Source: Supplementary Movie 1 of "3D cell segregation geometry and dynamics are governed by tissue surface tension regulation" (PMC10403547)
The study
The authors use fish and human cell lines, primary fish cells and zebrafish germ layer progenitors to study how cell-cell contacts, adhesion and actomyosin contractility relate to the way cells aggregate and sort in 3D mixtures.

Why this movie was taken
It is an example of the dual pipette aspiration assay, used to measure the force needed to separate two cells of the same type. The cells are untreated primary goldfish keratinocytes (label in frame: PFK-PFK), in suspension at 28 °C. One glass micropipette (internal radius about 3.5 µm) enters from each side, and each holds a cell by suction. In the protocol, cells are brought together and left for 1 min, then the pipettes are pulled apart at 20 µm/s; suction in the probing pipette is raised stepwise if an attempt fails. Single panel, brightfield, no fluorescent marker. Described as real time; frame interval not stated, no printed clock or scale bar.

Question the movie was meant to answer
How do two keratinocytes of this type behave when brought into contact and pulled on, and what do their shapes and contact look like?

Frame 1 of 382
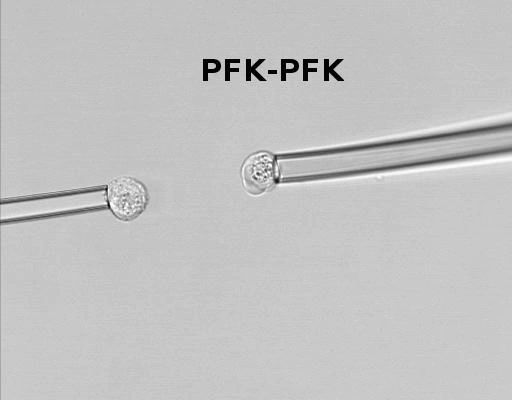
Two goldfish skin keratinocytes are held apart in suspension, so neither has yet any contact to build on. In the epidermis such cells adhere through cadherins linked by catenins to cortical actin, while myosin II tenses that cortex. Cortical tension tends to keep a free cell round. When two cells meet, cadherin binding, together with lowered tension at the interface, lets the contact spread, and the cadherin–actin linkage largely sets how much pull it survives (reviewed in PMC3722483). The assay will probe that balance by touching the cells together, then pulling until either the contact or a pipette's grip gives way.

For now, the cell on the narrower pipette is nearly spherical and granular, roughly 15–17 µm across judging by the pipette bore, as expected of a detached cell rounded by its cortex. Its partner is less uniform: organelles crowd toward the pipette mouth, and a smooth, clear crescent caps the free side. That crescent is probably a bleb or an organelle-free lamellar remnant of this normally motile cell type; brightfield cannot tell which. Neither cell shows a long tongue drawn into its pipette, so both surfaces resist the present suction, consistent with a cortex under tension, though the suction value is not given.

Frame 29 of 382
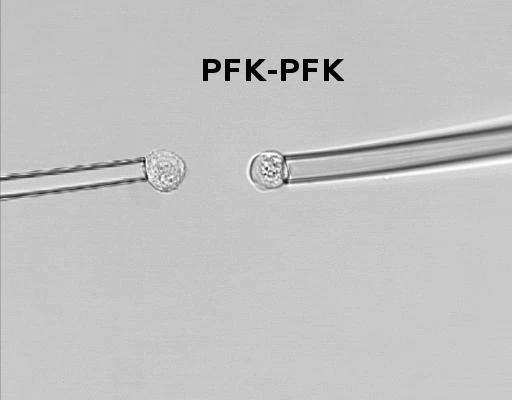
The keratinocytes have still not touched, so no adhesion has begun. Late in this interval the manipulator lifts the granular cell quickly into line with its partner, shortening the gap. That cell stays rounded and seated at its pipette mouth, so suction and its cortex easily withstand the drag of being moved through medium.

The partner changes more. Its clear cap, which bulged obliquely to one side, now lies more evenly over the free face, with the organelles still packed toward the pipette. The pipette first shifts back and carries the cell along with its cap unchanged; the cap evens out only a few frames after that movement ends. The cell probably rolled slightly in the mouth; a bleb spreading or partly retracting, or a small change of focus, could look similar.

The cap now faces the other cell and will probably be touched first. If it is a young bleb, it may have little cortical actin for cadherins to anchor to, whereas a lamellar remnant would be actin-rich.

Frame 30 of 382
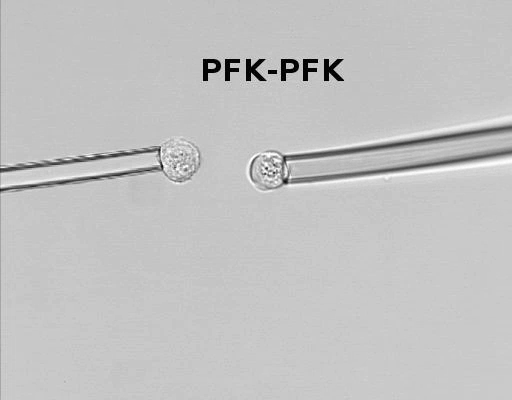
The two keratinocytes are still separate, so no cadherin bonds can have formed between them. What changed in this single frame step is imposed by the manipulator: the granular cell is carried about 7 µm, partly toward its partner and partly sideways, leaving a gap slightly wider than one cell diameter, and it now sits a little off its partner's axis.

The granular cell stays round and seated at the mouth. Its coarse granules keep roughly the same arrangement, so it is carried along without obvious rolling or being drawn further in. Viscous drag at this step is therefore too weak to visibly deform the cell or break the suction seal, as expected of a surface held by a tensed actomyosin cortex.

The partner's clear cap and crowded organelles are unchanged. One frame is too brief to tell a slowly retracting bleb from a stable lamellar remnant, so the nature of that surface remains open.

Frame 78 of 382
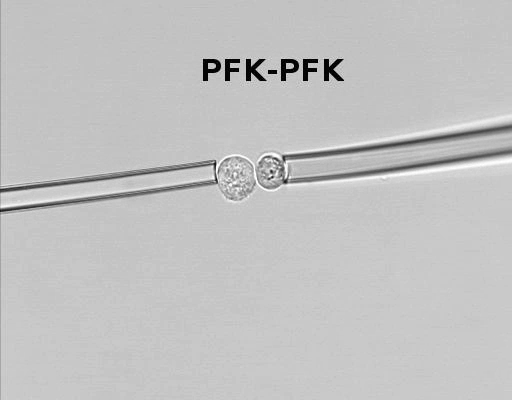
The two keratinocytes have been brought together and touch, or very nearly touch, from about frame 54, but they have hardly spread along each other. Both keep convex faces with a notch on either side, so cortical tension probably still outweighs any early cadherin binding. The bright seam between the cells may be an edge halo, so true membrane contact is uncertain. Near frame 63 the granular cell stops bulging into its pipette mouth and settles slightly off its axis, so its suction has probably been lowered or turned off; its slight flattening along the axis could still come from being pressed between mouth and partner.

The partner's clear cap first faces the approaching cell, then shifts to its flank as the two meet and bulges outward there over about ten frames. Pressure from the neighbour may have displaced a bleb, or the whole cell may have rolled. The flank crescent then changes in two single-frame jumps, and at the second (76 to 77) it all but vanishes while both cells shift and their edges alter together, though the pipettes look unchanged. Blebs in other cells take 1–2 min to retract (PMC4632591), so a cell pair that tilts or rolls explains this better than retraction. Whether the cap is a bleb or a lamellar remnant therefore stays open.

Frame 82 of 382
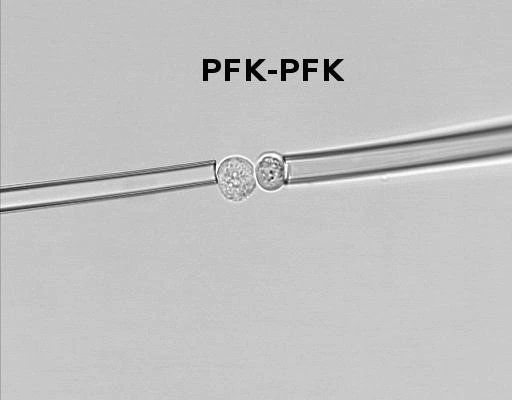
The keratinocytes stay pressed together, or very nearly so, with no resolvable spreading of the contact. Their facing surfaces remain convex and the notches beside the seam stay open, so any early cadherin binding has not yet visibly overcome the cortical tension that rounds each cell. That does not mean adhesion is absent: cadherins could already be bridging the two membranes and recruiting actin without changing cell shape, and brightfield would not show it. The next useful test is whether the cells stay joined when pulled.

The smaller partner keeps its crowded organelles, and the clear rim on its flank becomes a little more distinct, too slightly to tell a small new bleb from a change in tilt or focus. The partner is still seated at its mouth. The granular cell only rests against the edge of its own, off-centre and without bulging in, so it is probably no longer held by suction and its surface is not being tested there.

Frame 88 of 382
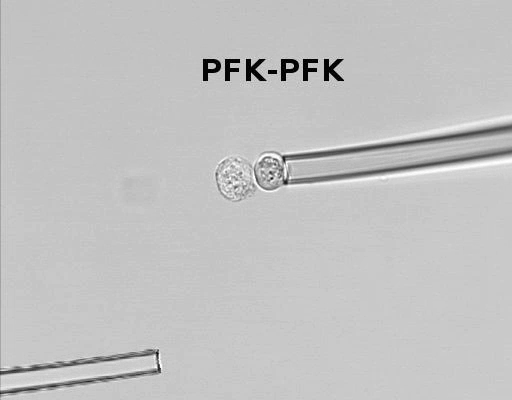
The granular keratinocyte has been released and now stays beside its partner with no pipette holding it, the first sign that the two cells may be adhering. Its pipette mouth slips slightly along the surface, then in one frame step lies far away, empty, while the cell stays put. The granules and outline also change at that step, probably because the cell tilts or changes depth as the mouth leaves; an out-of-focus speck drifts smoothly through it, so little or no recording time is missing. Early cadherin bonds could be holding the pair, but a cell at rest in still medium might also remain there without them; only a pull will measure strength.

The granular cell keeps a slightly flattened, less regular outline without the pipette, so pushing alone does not explain its shape. Its blurred corner beside the partner could be an early spreading edge, a small protrusion or defocus. The notches persist, so major contact spreading is not evident. Since the cell already sat off-centre at the mouth without bulging in, the release needed little or no change in suction.

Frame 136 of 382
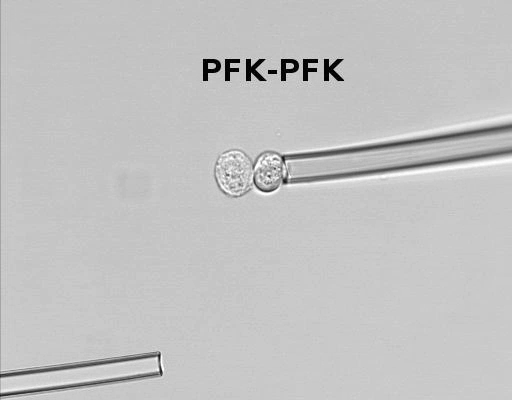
The two keratinocytes stay together with one cell still unheld, so the contact has time to mature before it is pulled. Persistence alone remains weak evidence of adhesion, because a free cell in still medium feels little force. For most of this interval the pair barely changes. Near its end, over about eight frames, the granular cell shifts by about 1.5 µm into line with its partner, loses its blurred corner and becomes a smoother oval, longer along the contact than across it. That corner was therefore transient or a matter of focus, not a steadily spreading edge.

The partner changes during the same shift: its granules look more dispersed, and its clear rim is now most evident on a different flank. The cells probably rolled against each other while attached, since the granular cell's movement is smooth rather than a jump; remodelling of each cortex, or a change of focus, could contribute. The granular cell's facing side looks flattened against the partner for much of the interval, which could reflect modest contact growth, yet both notches remain, so cortical tension probably still limits spreading.

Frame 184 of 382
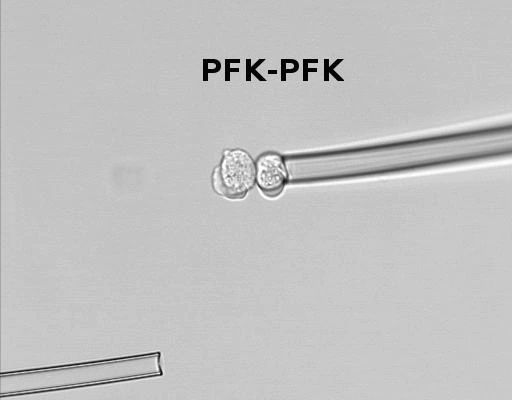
Both keratinocytes are now blebbing from surfaces away from their contact, probably because myosin II-driven pressure pushes membrane off weakly attached or locally ruptured cortex. The unheld granular cell first puts out a small clear lobe on one flank. The lobe widens, and new lobes then extend around the outer side facing away from its partner, while the granule-filled body becomes narrower. This spread around the cell suggests cytosol flowing into successive blebs as membrane detaches next to older ones. The partner's thin rim also swells into a smooth, clear crescent on the same flank, so its earlier blebbing was not a one-off. Smooth, rounded, organelle-free lobes favour blebs over lamellipodia, though only an actin marker would settle it.

The contact has not spread: both notches stay open and the granular cell's facing side is convex, so the flattening I read as possible contact growth has not held. High contractility would explain both blebbing and limited spreading. Adhesion strength remains untested.

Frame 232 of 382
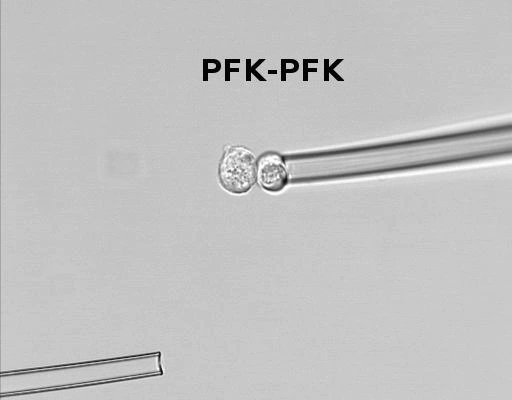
Both keratinocytes are now drawing their blebs back in, probably as actin and membrane–cortex linkers reassemble beneath the detached membrane and myosin II contracts the new cortex. The unheld granular cell loses its outer lobes gradually, and its granule-filled body broadens into the space they occupied until the cell is nearly round again, as expected if cytosol returns to the body and organelles re-enter. The partner's clear crescent thins steadily to a rim over the same period. Cell rolling or a focus change could contribute, but this progressive retraction in both cells strengthens the case for blebs rather than lamellar remnants. A small knob on the granular cell's other flank does the opposite at first: it enlarges while the outer lobes shrink, then dwindles but persists. It may be a fresh bleb taking up some of the displaced cytosol, or a membrane fold.

The contact does not visibly widen as the blebs withdraw: both notches stay open and the facing surfaces remain convex. Bleb retraction is therefore not accompanied by spreading, consistent with cortical tension still limiting the contact. The pair has not yet been pulled, so its adhesion strength remains unknown.

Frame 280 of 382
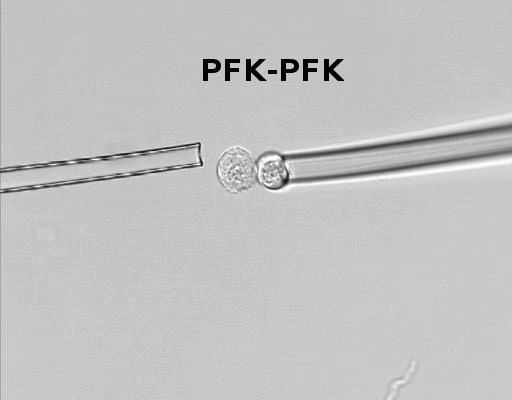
Both keratinocytes have settled into a quieter, rounder state before the pull, probably because reassembled cortex now lies under most of the membrane and holds it against internal pressure. The granular cell loses its flank knob early in the interval, so a lingering bleb is likelier than a lasting fold. Its granules then fill the body almost to an even outline, as expected if cytoplasm has re-entered the former lobes. Its paler edge is partly a focus change. The partner also becomes rounder around its central organelles, and neither cell shows a large new bleb.

The contact still does not spread: both notches remain open, so relaxation after blebbing has not visibly shifted the balance from cortical tension toward adhesion. The pair stays together as the empty pipette sweeps back through the medium and stops just short of the granular cell's free face. Surviving that weak drag suits adhesion but barely tests it, since the cell has not yet been gripped or pulled.

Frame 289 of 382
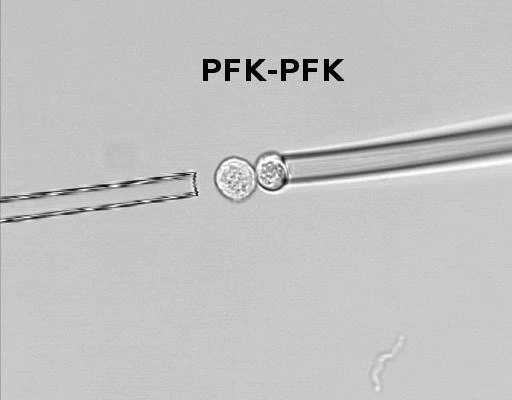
The granular keratinocyte swings about 4 µm around its partner without separating, so the pair behaves as if linked at a small, pivoting contact. It starts to move as the empty pipette sweeps close to its free face, but travels most of the way over the next few frames while the mouth stands almost still a short gap away. Fluid drawn in or pushed out by the pipette therefore probably drove it more than direct contact did. When the mouth backs away the cell does not follow it, meaning suction gained no lasting grip. The swing then stops and has only just begun to reverse, by less than 0.5 µm, so these frames cannot yet tell whether the contact rolled or slipped, with some cadherin bonds releasing and others forming, or was stretched elastically. This is a somewhat better hint of adhesion than sitting still, but a sideways nudge is not a separating pull.

The same cell now looks rounder with a crisper edge; the cell probably tilted or changed depth, so new cortical rounding need not be involved. Both notches remain deep and no new bleb appears, consistent with cortical tension still keeping the contact small.

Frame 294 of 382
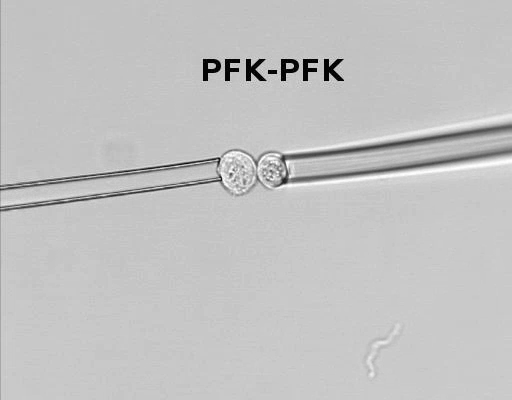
The granular keratinocyte is now back at a pipette mouth on its free side while still touching its partner, so both ends of the pair can soon be loaded. In all the cell swings about 3 µm back toward its partner's axis, undoing most of the earlier swing. About 2 µm of that comes in the first three frames, while the mouth is still roughly 8 µm away and at first still moving off to the other side; the rest comes in a jump as the mouth seats. The early part could be elastic recoil of a twisted contact, or flow from the pipette; the later part is probably suction or direct contact. Turning both ways without visible separation strengthens the idea of a small, pivoting contact, now perhaps with some spring to it, but pushing at the end also presses the cells together.

The granular cell becomes slightly narrower along the pipette axis and taller across it, as expected if its cortex deforms under a gentle push. No long tongue enters the bore, so either suction is still low or cortical tension resists it; this does not yet show a firm grip. The notches stay open, so compression has not visibly spread the contact. Both cells' granules look sharper and rearranged, largely because focus changes, so internal remodelling cannot be inferred.

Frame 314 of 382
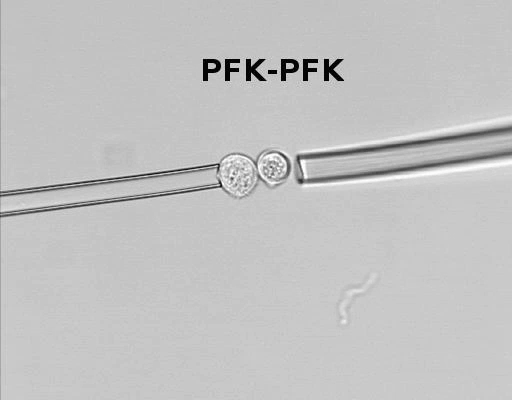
The contact has probably passed its first real pull: the partner's pipette lets go while the two keratinocytes stay joined. For most of the interval the partner sits at its mouth. Then, within about two frame steps, the mouth retreats roughly 6 µm and leaves it beside the granular cell, which stays on its own pipette. If suction was on, contact adhesion, presumably cadherin–catenin links to cortical actin, outlasted the grip, setting only a lower limit on strength. A deliberate release at low suction would look the same, so this needs a harder pull to confirm.

The notches stay open and neither cell visibly stretches, so a small contact under high cortical tension need not be a weak one. The freed partner shows a clear rim around its organelles, thickest where the mouth had been, and a small point on one flank. The point is already there before the mouth leaves, so the retreat did not make it; it may be a small bleb or membrane lifted by suction. The rim near the mouth could be either too, although the pipette previously hid that surface.

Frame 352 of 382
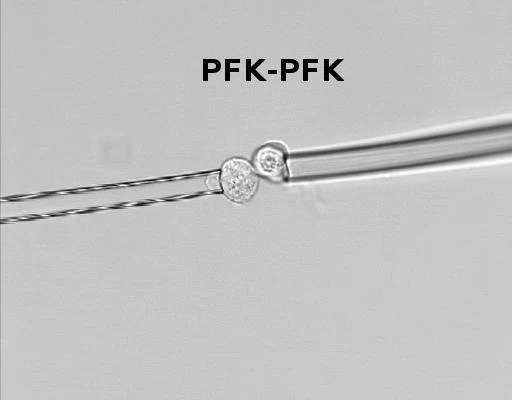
The contact outlasts a second grip: the pipette recaptures the partner, holds it for much of the interval, then backs away empty and leaves it on the granular cell before seating again. This retreat is as fast as the first one, and such repeated grip and loss matches the assay's stepwise attempts, so a deliberate first release now looks less likely. Cadherin bonds linked to actin probably carry the load, though the suction is not shown and the result remains only a lower limit on strength.

The granular cell now pushes a smooth, clear tongue about 5–6 µm into its pipette, the first obvious aspiration. It starts to form before the pipette retreats and is nearly full length within a few frames of it. Higher suction, raised ahead of the new attempt, or local cortical weakening could explain it; the absence of granules suggests bleb-like membrane detachment. The partner's clear crescent enlarges on one flank, probably a bleb driven by internal pressure or provoked by suction.

The partner also pivots about 3 µm around its neighbour. The notches stay open and no neck forms, so the contact resists separation while remaining small.

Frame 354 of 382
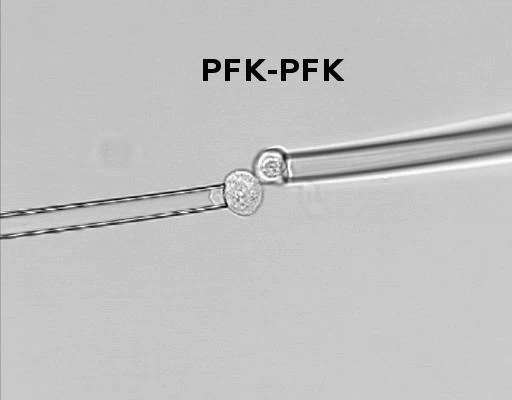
The contact carries the partner along as the manipulator moves the granular cell sideways, so the two keratinocytes still behave as a linked pair. Over two frame steps the granular cell travels about 4–5 µm across the pipette axis. The partner follows by only about 2 µm, swinging into line with its own mouth while the pair pivots about 10–15°. Suction could have helped centre the partner, so this motion is not a clean measure of adhesion. Centres slightly farther apart hint at light tension, but no neck or tether appears, and cadherin bonds probably release and re-form as the small contact turns.

The granular cell's clear tongue stays about the same length, so its surface has reached a near balance with suction over this brief step. The partner looks rounder and its flank crescent less prominent; rolling or seating in the mouth explains such a fast change better than active bleb retraction. Better alignment should let the next pull load the contact more directly.

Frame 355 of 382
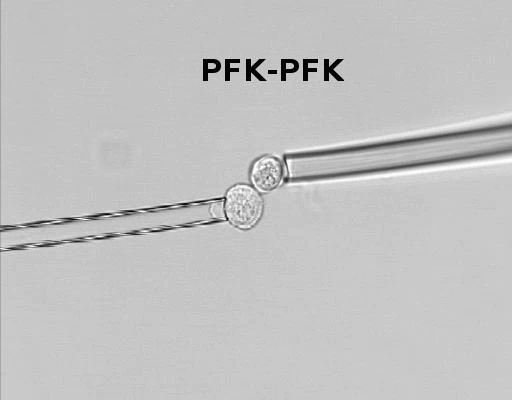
The contact now drags the partner off its own pipette, so the link between the two keratinocytes holds better than whatever suction is on that cell. As the manipulator carries the granular cell another 4–5 µm sideways in a single frame step, the partner follows by roughly 2–3 µm, leaving the centre of its mouth and resting at or just outside the rim. Suction would tend to centre it, so this motion fits adhesion better than the last one did. Low or released suction would make it easy, however, so it still gives no measure of strength.

The pair pivots by about another 10°, the notches stay open and no tether forms, consistent with cadherin bonds at a small contact that turns more readily than it parts. The granular cell's tongue keeps its length, so its surface still balances suction. The partner's granules look sharper and more spread, probably through rolling or focus. The better alignment I expected for the next pull has been lost.

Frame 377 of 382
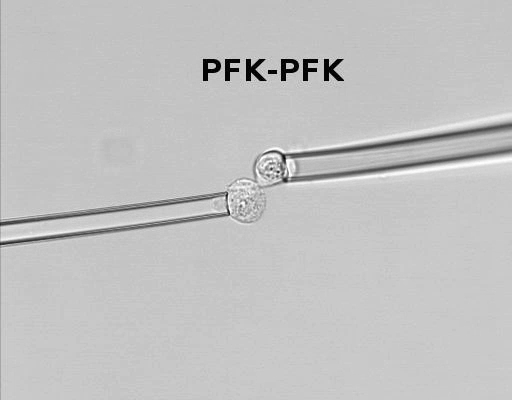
The partner keratinocyte is back in suction while still joined to its neighbour, so the contact can be loaded again from both sides. Early in the interval the partner reseats at its mouth and bulges a clear crescent on its outer flank within a single frame step. That crescent shrinks over the next few frames, and a smooth, clear tongue, roughly 4 µm long, becomes visible inside the bore. Suction probably pulled membrane and cytosol into the pipette, leaving the organelles outside; the crescent's cytosol may have been drawn there, although rolling of the cell could also move the bleb. The granular cell's tongue stays about as long as before, so its surface still balances suction.

On reseating, the partner also turns from round to angular, with a straight edge running from the contact to the mouth and a clear corner at the contact, so it may be held taut between adhesion and suction; a bleb pressed into that corner could look similar. From then on the pair hardly moves. The cells remain offset, with open notches, and no stretched neck appears. Cadherin–actin links probably hold a small contact that cortical tension keeps from spreading. The cells have still not separated, so their adhesion strength has only a lower limit.

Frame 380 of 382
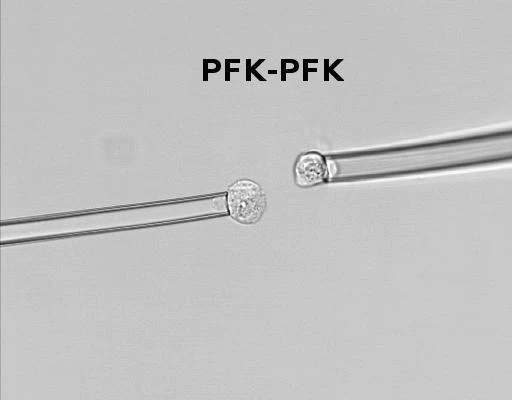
The contact has finally failed: the two keratinocytes part within one frame step as the partner's pipette retreats, and by the end they are roughly 12 µm apart. Both pipettes keep their cells and the clear tongues inside them stay much the same, so suction now outlasts the adhesion. This brackets the bond between the last suction that lost its grip and this one, though neither value is shown.

No membrane tether or long neck is resolved, although separating cells often stay joined by thin tethers in other systems (PMC3722483), and the granular cell neither shifts lastingly nor visibly deforms. The small contact probably peeled apart quickly under an off-axis load, with cadherin bonds failing together or their links to actin giving way; brightfield cannot tell which. The partner keeps the clear, blunt corner on the side that faced its neighbour. That corner formed when the cell was reseated, before this pull, so the separation did not create it; it may be membrane drawn out between contact and mouth, or an older bleb. It does not round up in these frames, so there is no obvious quick elastic recoil.

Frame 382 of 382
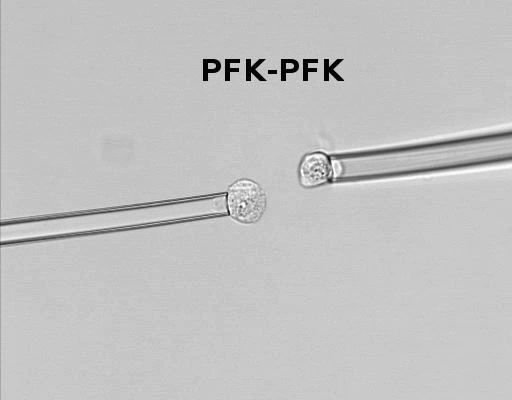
The two keratinocytes are now fully separate, and neither visibly recoils or reshapes as the gap widens. The partner is carried about 2 µm farther away in its pipette, while the granular cell stays nearly round and its facing surface is not drawn out. No tether appears, so any remaining membrane link is too thin to see here and too weak to deform either cell noticeably.

The clear tongues keep their lengths, so both surfaces still balance suction without the contact. The partner's blunt corner also persists although nothing pulls on it from the neighbour's side any longer. Purely elastic stretch would probably relax quickly, so an older bleb, or membrane that detached from the cortex when the cell was reseated, fits better, though these few frames cannot separate them.

Overall, this pair kept a small, barely spread contact through bleb cycles and pivoting, survived at least two lost grips, then parted abruptly. That fits cortical tension limiting contact size while cadherin–actin links, not visible here, probably bore the load.

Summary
Two goldfish keratinocytes build a small adhesive contact while each cell's actomyosin cortex keeps it round. Cadherin–catenin links to cortical actin probably carry the load, but no marker shows them. Times are frame numbers; if the pipette retreats at the protocol's 20 µm/s, one frame lasts about a quarter of a second, and the contact lasts about 1 min before the first pull, as the protocol says. No sign of cut recording was found.

The cells start apart (1–30) and touch, or nearly touch, from about 54. The granular cell has probably lost its suction by 63, is left free at 84 and stays beside its partner. Both cells bleb away from the contact (about 146–184), then withdraw the blebs and round up (184–280), as expected if myosin-driven pressure lifts membrane and a rebuilt cortex retracts it. The contact does not visibly spread for good.

When nudged, the pair pivots without separating and swings partly back (282–294). The partner's pipette then loses its grip at least twice, in retreats of equal speed (313, 345), and the partner is dragged off its mouth again at 355. With clear tongues aspirated in both pipettes, the contact fails within one frame step (377–378), leaving no visible tether, and both cells stay held.

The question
The movie answers this partly. Its description of shape and contact is clear: after touching, the keratinocytes remain two rounded cells with open notches and a small contact (88, 280), although each blebs for a time. Behaviour under pulling is also fairly clear: the contact outlasts some weak grips (314, 352), turns as the cells are moved (354–355), and then parts abruptly without a visible neck (377–382).

It does not give the separation force. Suction is not shown, early lost grips could include deliberate releases, and the load was off-axis. One pair cannot show what is typical, nor whether low adhesion or high cortical tension limits spreading.

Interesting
1. Both cells bleb and retract in overlapping periods (146–240), on surfaces away from the contact. This could mean contact or handling raises contractility, or that detached keratinocytes bleb anyway; the partner's clear cap at frame 1 would favour the latter if it is a bleb. In sampled frames of the matching EPC movie the cells carry thin spikes rather than large clear blebs, so the same handling does not make every cell type bleb. I am fairly confident these are blebs, but unsure of the trigger. Image membrane and F-actin in single and paired cells, with and without myosin II inhibition.

2. The contact pivots both ways without parting (282–294, 352–355), and the first swing is half undone (289–292) before the mouth returns. Bonds may turn over quickly, adhesion may be confined to a small patch, or the contact may be springy. My confidence is low to moderate, since flow and pipette contact also moved the cells. Apply controlled rotation while imaging tagged cadherin, with calcium removed as a control.

3. The partner keeps a blunt, clear corner after separation (378–382), while the granular cell stays nearly round. The corner appears at the contact when the partner is reseated (about 358), well before the final pull, so separation did not make it: membrane may have been drawn out between contact and suction, or an older bleb was trapped there. My confidence is low, as few frames follow. Record longer with membrane, actin and cadherin markers to see where the link breaks.

